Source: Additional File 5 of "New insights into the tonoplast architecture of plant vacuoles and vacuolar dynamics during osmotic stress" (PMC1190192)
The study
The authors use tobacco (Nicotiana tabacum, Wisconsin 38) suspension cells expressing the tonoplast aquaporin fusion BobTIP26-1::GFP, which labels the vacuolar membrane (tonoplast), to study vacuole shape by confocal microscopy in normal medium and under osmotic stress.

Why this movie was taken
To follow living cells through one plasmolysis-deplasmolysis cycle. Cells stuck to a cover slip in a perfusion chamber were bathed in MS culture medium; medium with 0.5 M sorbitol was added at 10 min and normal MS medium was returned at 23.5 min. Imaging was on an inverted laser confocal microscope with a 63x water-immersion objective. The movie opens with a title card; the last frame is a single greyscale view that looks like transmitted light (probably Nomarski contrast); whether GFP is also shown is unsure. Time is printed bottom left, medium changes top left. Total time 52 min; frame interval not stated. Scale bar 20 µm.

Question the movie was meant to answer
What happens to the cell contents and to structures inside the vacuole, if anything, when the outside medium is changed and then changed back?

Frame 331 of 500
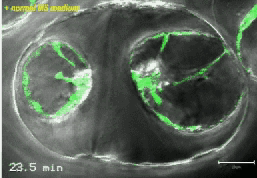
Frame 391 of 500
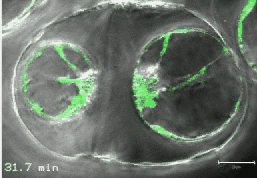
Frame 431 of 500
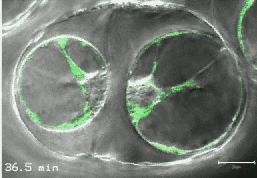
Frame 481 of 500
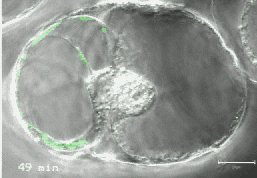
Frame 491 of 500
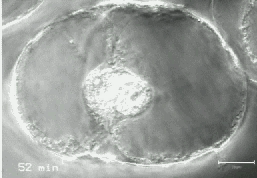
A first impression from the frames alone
Strands in both cells lose label from the cortical end during re-swelling, the opposite of the gaps seen at full plasmolysis. Seen: around 22-28 min the neighbour's strand and the long strand are labelled toward the cortex but interrupted before the nucleus. From about 33 to 49 min the pattern reverses: all three strands lose label at the cortex first and end as nucleus-side stubs, while a thin unlabelled thread still reaches the cortex from the long strand until at least 38.5 min. The notes treat these strands one by one and do not remark on the shared reversal. Inference: either nuclei and cortex move relative to the optical plane in the same way in both cells, or membrane drains along strands toward the nucleus as the surface grows. The first reading matters because TIP-GFP covers the nuclear areas at the same time as the nuclear-end gaps, so the apparent perinuclear gathering of membrane could partly be a face-on view of tilted nuclei.

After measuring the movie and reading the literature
Strand label probably leaves the focal slice
As a plant cell and its neighbour re-swell after sorbitol shrinkage, green membrane label on three strands crossing their vacuoles is lost from the outer end first, but two of the three looked similar before any stress and two of the three stay visible in ordinary light where the green has gone, so the strands have more likely left the thin confocal slice than lost their membrane.

When these tobacco cells re-swell, does vacuolar membrane run along cytoplasmic strands toward the nucleus? The cause cannot be settled: there is no z-stack or membrane tracer of these cells. What can be said is that green label is lost from the cortical end first in 3 of 3 strands (two cells, one movie), and that an optical cause fits better than drainage.

The retreat is plainest on the long strand: its labelled band ends 65 px from the nucleus at 23.5 min, 38 px at 36.5 min and 16 px at 44 min. The short strand reverses between 31.7 and 36.5 min, from cortex-labelled to nucleus-labelled. The neighbour's strand does not show the reported reversal: a nuclear stub is present throughout and cortical loss comes only at 41-44 min.

Before any sorbitol, 2 of 3 strands already appear as green nuclear stubs: the long strand at all four times measured, the neighbour's at 0-4 min. The short strand does not. So for two strands the late view resembles an unstressed one.

In 2 of 3 strands a thread remains in transmitted light where green has gone: the long strand at 31.7-38.5 min, the neighbour's at 46.5-49 min. A strand crossing a vacuole is wrapped in tonoplast (established knowledge), so missing green probably means it lies outside the confocal slice. The short strand fails this test, near bright edges that weaken it; the long strand's thread disappears at 41 min. The plasmolysed-cell stack shows labelled strand parts shifting with depth, and Figure 3 shows that single planes mislead about continuity.

Fading is real: all green is gone by 52 min. Yet dimming the 23.5 min image to the level of 36.5 min leaves 70% of the long and short cortical parts labelled, where almost none is seen, and cannot produce the short strand's new nuclear label. Later stubs are confounded.

Against my reading: wall sharpness shows no clear focus change, the long strand's projected length barely changes, and the authors describe strands as static and nuclear position as nearly constant. Tilt or plane shift is therefore inferred.

The source paper reports strand persistence but not label order; its only perfusion figure shows plasmolysed cells. A later ER study reports focal-plane loss on turgor loss. Searches found no nucleus-ward tonoplast drainage.

Verdict: a partly confirmed display pattern, about 75% likely optical sectioning. Drainage is unsupported (about 6%), though not excluded in the short strand. Gaps in single-plane tonoplast label should not be read as membrane movement.

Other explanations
Bleaching or dimming below the overlay cut-off: about 9% as main cause; likely contributor from 41 min. For: green falls to 0 by 52 min. Test run: uniformly dimming the 23.5 min image to 0.76 (the field ratio at 36.5 min) leaves 0.70 of both LONG and SHORT cortical parts labelled; observed about 0 for LONG at 36.5 min and 0.07 for SHORT, and dimming cannot fill SHORT's nuclear end (0.00 at every level). For LEFT, dimming to 0.60 leaves 0.63, observed 0 at 46.5 min when the field ratio is 0.58. Non-uniform bleaching was not tested.
Real remodelling, thinning or streaming of strands, including TIP depletion from part of a strand: about 10%. For: strands remodel at 0-10 min without stress; SHORT has no demonstrable thread after label loss. Against: LONG and LEFT threads remain after label loss.
Membrane drains along strands to the nucleus: about 6%. For: outer edges retreat and LONG's band brightens until 44 min. Against: pre-stress stubs in 2 of 3 and persisting threads in 2 of 3. No tracer of flow exists, so it is not excluded, least of all in SHORT.

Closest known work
PMC1190192 (opened): nearest; same cells, reports strand persistence through the cycle and that single planes misrepresent vacuole continuity. Not in it: the order of label loss along strands. PMC5853952 (opened, passages): plasmolysis-deplasmolysis of ER in hypocotyls; turgor loss caused loss of focal plane that was then readjusted; same imaging problem, different membrane. PMC4844282 (opened, passages): actin from nucleus through transvacuolar strands in a plasmolytic cycle; no tonoplast label. PMC4411111 (opened, passages): bulbs may hold membrane when strands fail to elongate; no osmotic cycle in passages read. Six searches found no report of nucleus-ward tonoplast drainage on re-swelling. What is left as new is only a description of label order in three strands of one movie.

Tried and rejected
Uniform dimming as sole cause: rejected for LONG and SHORT up to 36.5 min by simulation. Lateral stage movement: wall shifts under 1 px until 41 min; the 46.5 min top-wall value (6.7 px) is treated as a registration outlier. Focus change from wall sharpness: not shown, not excluded. Strand breakage: argued against in LONG (to 38.5 min) and LEFT (46.5-49 min), not testable in SHORT. Paths at frames 131-291 missed LONG in places and were not used.

